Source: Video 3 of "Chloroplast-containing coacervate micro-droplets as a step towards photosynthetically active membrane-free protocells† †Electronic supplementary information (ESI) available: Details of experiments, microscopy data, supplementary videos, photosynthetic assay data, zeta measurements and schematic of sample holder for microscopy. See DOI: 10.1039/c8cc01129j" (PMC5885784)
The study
The authors isolate intact chloroplasts from spinach leaves and mix them with membrane-free liquid droplets made of two polymers, PDDA (positively charged) and carboxymethyl-dextran, as a protocell model. They vary the polymer ratio to change the droplets' surface charge.

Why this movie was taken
It is part of a comparison of droplets of different surface charge. Here the droplets should be the negatively charged type (PDDA : CMDX monomer ratio 1 : 20, about -30 mV); if the match is wrong, they are the positively charged type. Isolated chloroplasts are about -25 mV. Colour bright-field microscopy of one field, one panel, no fluorescent marker: chloroplasts are green from their own pigment, with a grainy texture, and the droplets are the round, low-contrast bodies. Chloroplasts average 5 µm wide and 1 µm thick. Shown in real time; 408 frames, frame interval not stated, no clock or scale bar.

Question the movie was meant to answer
How do a chloroplast and a droplet of this surface charge behave when they meet, and does this change over time?

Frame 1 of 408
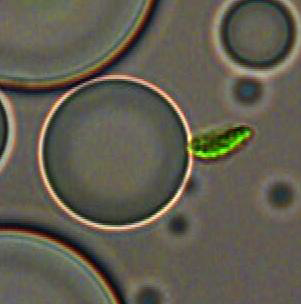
A spinach chloroplast taken out of its cell is meeting a protocell model: a liquid droplet of PDDA and carboxymethyl-dextran, held together by charge pairing between the polymers and bounded by no membrane. In a leaf, the chloroplast's stacked thylakoids capture light and its stroma fixes carbon, all inside a double envelope whose lipids and proteins give it a net negative surface charge. The study's two companion movies show chloroplasts captured and wetted by droplets, as described for the positive type, so this droplet is most likely the dextran-rich, negative one. Both surfaces should then repel each other, leaving the chloroplast free or at most loosely held. The experiment asks whether that happens, and whether the outcome changes with time.

At the start, one end of the chloroplast meets the edge of a droplet roughly twice its length across, with nearly all of its body still in the surrounding solution. Its narrow profile suggests a disc seen tilted or nearly edge-on, and its pigmented grains fit grana, though the image cannot prove the envelope is intact. The droplet stays round where they meet, so there is no sign of engulfment. A single frame cannot tell adhesion from chance contact or slight overlap at different depths.

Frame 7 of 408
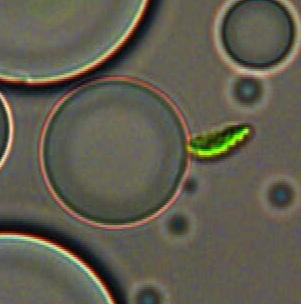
The chloroplast and droplet keep the same relationship over these few frames: the organelle still meets the droplet end-on, at the same point and angle, and neither wetting nor engulfment has begun. The droplet stays round right up to the meeting point, so its interfacial tension is still holding its shape and no polymer-rich liquid is visibly spreading along the envelope.

The thinner droplet rim and the smoother-looking chloroplast interior come from a focus shift, since the rims of all the droplets change together; they do not show polymer rearrangement or loss of grana.

Holding still could mean weak adhesion, but the interval is short and the neighbouring small droplets barely move either. A chloroplast merely resting beside the droplet, or on the slide, would look the same, so this does not yet tell repulsion from binding.

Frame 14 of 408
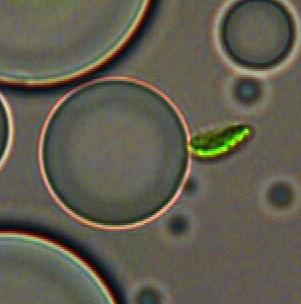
The system has not visibly changed: the chloroplast still meets the droplet at one tip, with the same tilt, and its body has not been drawn in or pushed away. The droplet's rim fades and then sharpens while its outline stays the same, and the chloroplast's grainy texture returns with it. That supports the earlier reading that these are focus changes, with no loss of grana.

Strong attraction would favour a growing contact, with the chloroplast swinging to lay more of its envelope against the droplet or the liquid creeping along it. Neither happens here, which fits weak or no adhesion between two negative surfaces, but slow wetting or a chloroplast resting on the slide is still possible. The droplet also stays separate from the larger one beside it. Like charge probably helps keep such droplets from merging, though their rims focus differently, so they may simply overlap at different heights without touching.

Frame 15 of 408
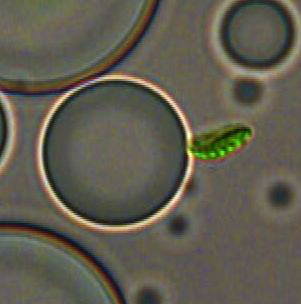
The chloroplast and droplet have not changed their relationship: the organelle still meets the droplet at one tip, at the same angle, with no wider contact and no liquid climbing its envelope. One frame is too short to weigh repulsion against weak adhesion any further.

The new focal plane does show the chloroplast's interior better. A row of separate pigmented grains now lines its long convex side, where the previous frame showed a nearly continuous band. Thylakoids could hardly restack within one frame, and every droplet's rim changes too, so this is focus. Grains of this size and spacing fit grana, the chlorophyll-rich thylakoid stacks, which suggests that the inner membranes kept their organisation through isolation and beside the droplet. It does not prove that the envelope is sealed or that photosynthesis continues.

The droplet and its larger neighbour now appear to touch, but each keeps its own unbroken curve with no connecting neck, so they have not begun to merge.

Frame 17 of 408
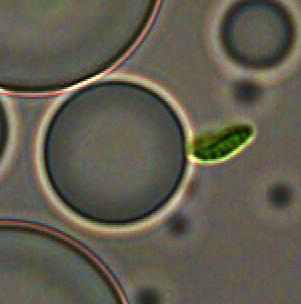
The chloroplast and droplet still hold their tip-to-edge arrangement: the organelle has not swung, sunk in or drifted off, and the droplet stays round at the meeting point. What changes is the focal plane, so the darker grains and the new bright line along the chloroplast's convex side are not thylakoid loss or a polymer coat spreading over the envelope.

The focus shift does give a clue about depth. The chloroplast's grana and its droplet's rim lose sharpness together, while the rims of the two largest droplets become crisper. The organelle therefore probably lies near the droplet's widest level, which makes true contact more likely than chance overlap, though a thin film of solution could still separate them. The larger droplets' widest levels probably lie at another height. The bright seam with the upper neighbour is thus better explained by overlapping rims than by fusion, since both curves remain unbroken.

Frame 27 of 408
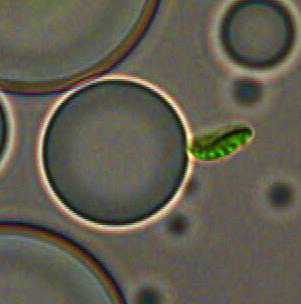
The chloroplast stays with one tip at the droplet's edge, neither drawn in nor pushed off, and the droplet keeps its round outline where they meet. The only clear change is focus, which steadies and then shifts quickly in the last few frames.

That shift supports the earlier depth reading: the chloroplast's beaded row and the droplet's rim sharpen together, while the rims of the two largest droplets broaden and blur. The beads return along the same convex side, in nearly the same pattern as when focus last stood at this level, as expected if the grana stay stacked in a fixed arrangement and the organelle has hardly turned meanwhile. The bright seam with the upper neighbour fades as its rim defocuses, leaving two unbroken curves, so there is still no sign of fusion.

A free disc this size should wobble slightly by Brownian motion within about a second. The chloroplast's steadiness could come from weak adhesion, from the slide, or simply from too short an interval, since the frame interval is unknown.

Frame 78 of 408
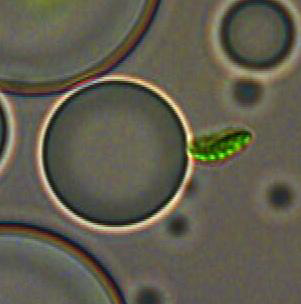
The chloroplast is rocking about its long axis while one tip stays at the droplet. It rolls to show more of its broad face, with grains scattered across it, then turns back to a thin, nearly edge-on profile and partly reopens. The droplet rims hardly change meanwhile, so this is real rotation, unlike the earlier texture changes, which came and went with focus.

The back-and-forth is probably Brownian, and it argues against the organelle lying stuck flat to the slide. Rolling this freely is what an unattached disc would do between collisions with a like-charged droplet. A tip that keeps its place while the body rolls would also fit a small, weak contact, so position alone cannot decide between the two. The end facing the droplet looks broader while the face is open and narrows again when it closes. That reversal comes from the roll and is not liquid spreading along the envelope. The droplet stays round, so there is still no wetting or uptake. The grains keep reappearing as the disc turns, as intact grana should.

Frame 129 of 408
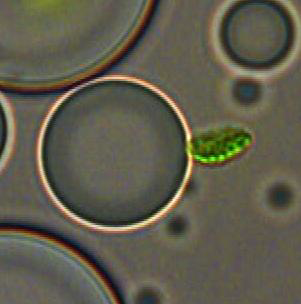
The chloroplast keeps rolling about its long axis while one end stays at the droplet. It first turns more nearly edge-on, so its grains crowd into an almost continuous band, then opens slowly to show more of its grainy face, with the beaded row distinct again. Focus shifts slightly too, but it would not broaden the organelle while leaving the droplet's size unchanged.

The two have stayed close through another turn, with no visible gap opening between them, yet the droplet does nothing to stop the turning. Proximity of this kind could mean weak adhesion, or only that the organelle diffuses too slowly to leave. The long axis hardly swings, so the motion is more like turning on an axle than swinging on a hinge. That too needs no bond, since pivoting the whole body about its tip through the solution meets more drag than rolling.

The end against the droplet looks slightly broader as the face opens, probably because of the roll. The droplet stays round and the body remains outside, so wetting or uptake is still not evident.

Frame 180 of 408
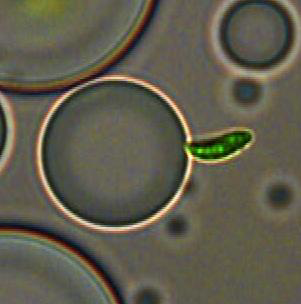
The chloroplast rolls back to edge-on while its end stays at the droplet. It barely turns at first, then closes more quickly towards the end of the interval, its broad grainy face narrowing to a thin, curved, crowded band. The droplet rims hold constant, so this is rotation, and the curve suggests the disc is bowed rather than flat.

The end at the droplet narrows too, to about half its earlier width, which supports the roll as the cause of its earlier broadening and argues against spreading contact. Liquid that had wetted the envelope should resist being turned off it. The tip now appears to overlap the rim, but by only a few hundredths of the organelle's length, too little for this kind of image to separate shallow wetting from a tip pressed against the droplet or lying slightly above or below its widest level. The body remains outside and the droplet round, so there is no uptake.

A bright line runs along the convex side as the disc turns edge-on. Here focus is steady, so orientation produces it, whereas the similar line around frame 17 came and went with focus. Neither needs a polymer coat.

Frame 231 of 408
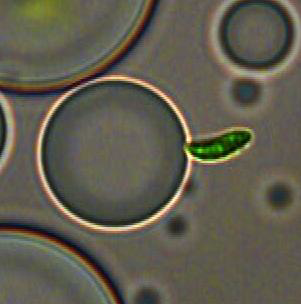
The chloroplast has paused in its nearly edge-on pose, with only slight flickers in its grain pattern and no roll as large as the earlier ones. Its tip stays at the same spot beside the droplet, and the small apparent overlap at the rim has not deepened. If that overlap were the start of wetting, liquid that gained energy by covering the envelope should have kept advancing, so a like-charged, non-wetting surface fits better.

A disc resting freely on the slide should tend to settle onto its broad face. Staying on edge could mean that the droplet's side props it or weakly holds it, or that the pause is chance in Brownian rolling. The frames do not separate these.

The larger upper droplet overlaps a blurred pigmented patch, probably another chloroplast out of focus, which has been coming slowly farther into view. It could be inside, above or below that droplet, so it is not evidence of uptake.

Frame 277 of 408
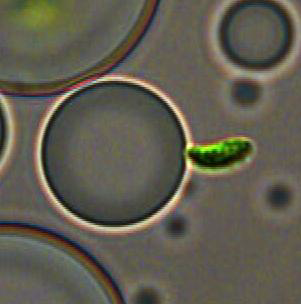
The chloroplast's near-edge-on pause gives way to small back-and-forth rolls through the edge-on position. Its grain pattern brightens along the concave side as it tips past edge-on, returns to the earlier ribbed view, then shifts back. The grains return in the same arrangement, as fixed grana should. In the last frames it looks slightly broader, though a focus change there could contribute.

Meanwhile the whole organelle drifts sideways around the droplet by about an eighth of its own length, its free end swinging toward the smaller droplets near the host's lower edge and its tip sliding a shorter way along the rim. Those small droplets stay fixed in place, so this is the chloroplast's own movement and not drift of the sample. My axle comparison was therefore too rigid: nothing pins the tip to one point. Brownian motion or gentle flow could slide an unattached, repelled organelle along the surface like this. A weak contact on a liquid interface might also allow it.

The tip stays at the interface without visibly sinking deeper, and the rim remains round, which fits touching without wetting.

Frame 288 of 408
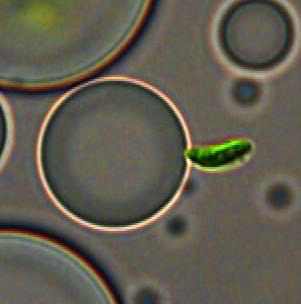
The chloroplast keeps its end-on position at the droplet, and the sideways swing of its free end has stopped for now. A swing that stalls fits Brownian wandering or fitful flow better than steady attraction, which should keep laying more of the envelope against the droplet.

The plane of focus shifts through the pair here. The body looks slightly fuller, then slim again as the droplet's halo widens and thins, so much of the broadening I noted at frame 277 was probably focus. The pigment stays brighter along the concave side throughout, so the disc has probably kept the same tilt, just past edge-on. The tip's slight overlap with the rim shows more clearly once the halo thins, but the droplet is not visibly dimpled or drawn along the envelope, so wetting is not shown.

The seam with the upper droplet brightens and darkens with focus while both curves stay unbroken, so the two liquids still have not fused.

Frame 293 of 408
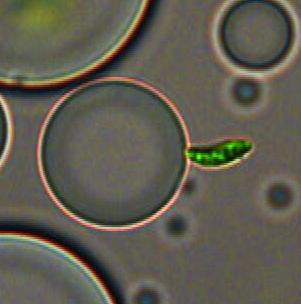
The chloroplast begins to roll back through edge-on while its tip keeps its place at the rim. Its pigment was brightest along the concave side; over these frames that side darkens, the body slims, and separate grains appear as a beaded row along the convex side of the half nearest the droplet. Focus also changes slightly, but a larger focus change just before left the concave side the brighter one, so rotation is the likelier cause. The half near the droplet changes first, as it might if the disc is bowed or slightly twisted. The same grains come back into view, which fits thylakoid stacks held in a fixed arrangement.

The free end has not resumed its swing, and the droplet stays round with no liquid creeping along the envelope. Turning one way and then back, with no gain in contact, is what Brownian motion would produce.

The tip's small overlap with the rim persists as the halo thins, so it is unlikely to be only a halo effect. It has not deepened, and shallow wetting still cannot be told from a tip lying slightly above or below the droplet's widest level.

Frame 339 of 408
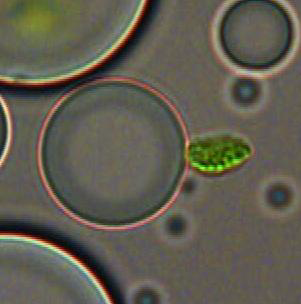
The chloroplast makes another large roll about its long axis while its end stays at the droplet. It first completes its turn through edge-on, where it is thinnest, then opens quickly to show its broad, grainy face, and finally closes slightly. The droplet's outline stays constant, so this is rotation, not swelling. The near-edge-on pause was therefore temporary, and nothing at the droplet's surface stops the organelle turning, probably under Brownian motion.

The open face looks paler because light crosses the thin disc through less chlorophyll than when it is edge-on; pigment need not have been lost. Separate grains cover the face and a brighter beaded row follows the convex margin, as expected if the grana remain intact.

The organelle now faces the droplet along a longer stretch of rim. The stretch was about as long when the face opened early in the movie, and it shrank again when the disc turned edge-on, so it reflects orientation and not spreading. The body stays outside and the droplet round, so there is still no wetting or engulfment.

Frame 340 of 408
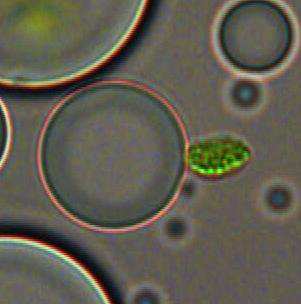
The chloroplast keeps its broad, grainy face open and its end against the droplet, with no change in their relationship. Every droplet shifts by about the same amount in the same direction, the distant ones included, so the stage or sample moved as a whole. The pair moving together here is therefore not the test of adhesion I wanted at the start: an unattached chloroplast would have been carried along too.

Relative to the droplet, the organelle looks at most slightly fuller and blunter at its free end, with grains spread more evenly over its face. This could be a little more rolling, reversing the slight closing just noted, but one frame cannot separate that from flicker. The contact is no longer than before and the droplet stays round, so nothing suggests that the longer meeting edge seen with the roll is growing into wetting.

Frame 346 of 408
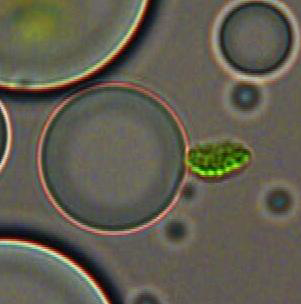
The chloroplast begins to roll gently back toward edge-on while its end stays on the droplet. Its face stays broad for most of the interval, then narrows slightly in the last frames as the upper part darkens and the beaded row stands out along the convex margin. The droplet rims barely change, so a small roll explains this better than focus does. It is close to the limit of what can be read, but it suggests that the slight fullness in the last note was a brief wobble. Turning both ways fits Brownian rocking, with no steady pull laying the organelle's face onto the droplet.

The whole field shifts together again, so the pair's shared displacement still says nothing about adhesion. Relative to the droplet, the end keeps its place, the contact has not lengthened and the rim stays round. The longer meeting edge seen with the open face has therefore not gone on to wetting or uptake.

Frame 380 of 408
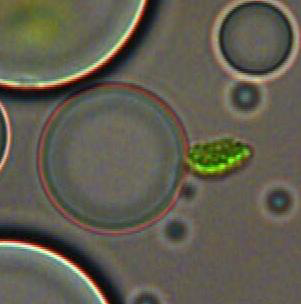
The chloroplast's gentle closing reverses: it rolls slowly open again, showing its broad, grainy face most fully around the middle of the interval, then closes faster over the last few frames, leaving a slimmer body with grains crowded along the convex margin. Focus also shifts at the end, thinning and darkening the droplet's rim and probably blurring the beads into a band. The opening came while the rim was steady, however, so that part is rotation. Another reversal fits Brownian rocking rather than a steady pull.

The meeting edge lengthens slightly as the face opens and shortens as it closes. That again argues against spreading contact; liquid that had wetted the envelope should tend to keep its hold. The free end also tips slightly away from the small droplets while they stay in place, so its earlier swing was probably not attraction toward them. The host stays round and the organelle outside, consistent with an organelle that jostles beside the droplet without wetting it.

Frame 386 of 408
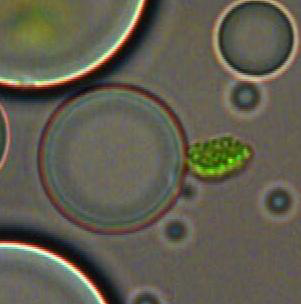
The chloroplast keeps its end at the droplet and looks slightly fuller again, with separate grains returning across its face where they had crowded along the convex margin. The droplet rims change gradually over the same frames as focus moves on, the host's own rim turning darker and broader, so focus explains much of this, though a small roll back open may add to it. The fast closing I described at frame 380 was therefore probably partly a focus effect as well. The grain pattern comes back in the same layout, as expected of thylakoid stacks that stay fixed inside the organelle.

The meeting edge does not clearly lengthen as the body fills out, the tip sinks no deeper, and the droplet stays round beside it. With no liquid advancing along the envelope, this still fits a droplet that gains little by covering a negatively charged surface. Whether any bond exists at the tip cannot be seen.

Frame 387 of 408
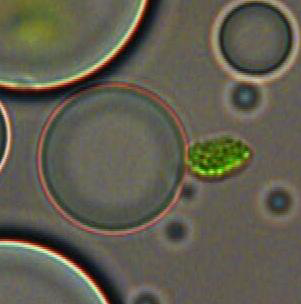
The chloroplast and droplet keep the same relationship: the organelle's end stays at the same place on the rim, the meeting edge is no longer, and its broad face has neither rolled nor been drawn in.

Only the focal plane jumps, but that helps place the contact in depth. The host droplet's rim flips from dark to bright, as a refractive edge does when focus crosses its widest level, while the chloroplast's grains stay sharp through the flip, and even a little crisper. This strengthens the earlier reading that the organelle sits near the droplet's equator and so probably touches it, rather than lying above or below it, though a thin film of solution could still separate them.

The larger neighbours seem to expand toward the host because their rims shift outward as they near focus; this is not swelling or approach. The host's curve and the upper neighbour's remain unbroken, with no fusion.

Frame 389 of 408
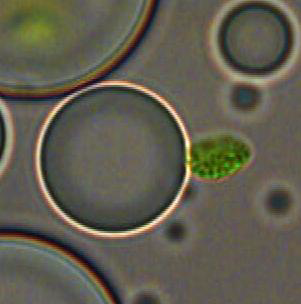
The chloroplast stays end-on to the droplet, without rolling, being drawn in or widening its contact; only focus moves, but it tells us more about how the pair sits in solution. The host droplet has just completed its rim flip, the two largest are only now losing rim contrast, and the smaller droplet farther off never flips, only blurring further. That order, by size, suggests that the droplets rest on a common surface, with larger ones reaching their widest level farther from it.

The chloroplast's grains turn from bright to dark just after the host's flip, which refines my last note: its visible grana probably lie near, but not exactly at, the host's widest level. A free chloroplast should tend to sediment, so something may be supporting it there. Weak adhesion could do so, but so could slow settling, a lean against the droplet's side, or an error in judging height from contrast, since bowed, pigmented discs and clear droplets change contrast differently. The pigmented tip still overlaps the rim very slightly, while the droplet stays round, so there is no sign of uptake.

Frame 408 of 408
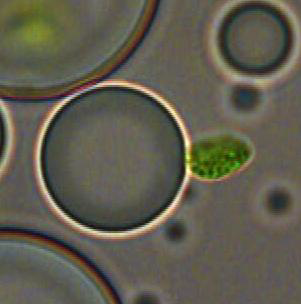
The chloroplast ends the movie beside the droplet, one end at its rim and its body in the surrounding solution. It keeps the same angle and fairly open face. Its grains crowd slightly toward the convex margin, but the droplet rims shift at the start of the interval too, so focus explains this as well as a tiny roll would.

Over the recording, the organelle has rolled repeatedly and slid a little around the rim, and its meeting edge has only followed its orientation, without lasting lengthening or deepening. The authors describe a negative pair like this one as colliding several times without interaction or attachment, and the free turning here fits that. Negatively charged coacervates likewise left liposomes unwetted until positive lipid was added [PMC9354246]. The lasting closeness could still hide a very weak contact, since a thin film of solution is too small to see. Slower uptake after the movie remains possible.

The upper neighbour's rim broadens with focus and overlaps the host's, but no neck forms, so the liquids stay separate. The pigmented patch there never sharpens, leaving its position, inside or outside that droplet, unresolved.

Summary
Spinach chloroplasts carry a net negative charge on their envelope, and the polymer droplet, a membrane-free liquid, keeps its round shape by interfacial tension. A chloroplast and a droplet already meet end-on at frame 1. Through frame 27 only focus changes. The organelle then rolls about its long axis, opening to its broad face near frame 44, closing by frame 70, and reaching nearly edge-on again by frame 180. By frame 277 the whole organelle has drifted about an eighth of its length sideways, its free end swinging and its tip sliding along the rim. It rolls back through edge-on over frames 288–300, opens widely by frame 339 and stays fairly open to frame 408. Brownian motion, perhaps with gentle flow, probably drives this, while the smallest droplets nearby stay fixed. The grains return in a similar layout, as expected of intact grana.

The droplet stays round and the chloroplast's body stays outside. The meeting edge is longer at the end than at frame 1, but it was just as long near frame 44, so it follows the roll and shows no lasting spread.

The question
Largely answered for this pair. The chloroplast and droplet stay close, yet the droplet neither wets, captures nor stops the organelle, which keeps rolling and slides along the rim (frames 44, 180, 277, 339, 408). Its orientation changes with time, but its place outside the droplet does not. The two companion movies, which match the positive droplets, look quite different: in one the chloroplast is pulled into the droplet's edge within about ten frames, and in the other its contact broadens until the droplet is reshaped around it. The authors report no interaction or attachment for negative droplets, even after several collisions.

The movie does not show the first approach, and separate collisions cannot be made out, because no visible gap opens. Persistent closeness could be slow diffusion beside a repelling surface or a very weak contact; a film of solution would be invisible. In the gradual-wetting companion, an edge contact lasted hundreds of frames before broadening, so one pair over 408 frames cannot by itself exclude slower wetting.

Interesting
The chloroplast stays by the droplet with its margin, never its broad face, although the positive droplets end up with a face laid against them. Repulsion may make the larger contact costly, while crowding, slow diffusion or a tiny adhesive patch keeps the organelle near. The closeness is clear; the cause is a guess. Longer recordings, an envelope dye, labelled PDDA and varied salt would test it.

A blurred pigmented patch lies farther within the larger upper droplet's outline in frames 277–408 than in frame 1, beyond the shared field shift. It could be a chloroplast moving inside, above or below that droplet. The displacement is fairly clear, its depth is not. Confocal stacks with chlorophyll autofluorescence and labelled polymer would decide; one inside would show that uptake is possible.

The disc looks bowed when edge-on (frames 180–303). A chloroplast in the capture movie is crescent-shaped before it touches its droplet, so the droplet need not cause the bow. It may be native or an osmotic effect of isolation; I am moderately sure of the bow, unsure of its cause. Imaging chloroplasts in leaf cells and in buffers of different osmolarity would separate these.

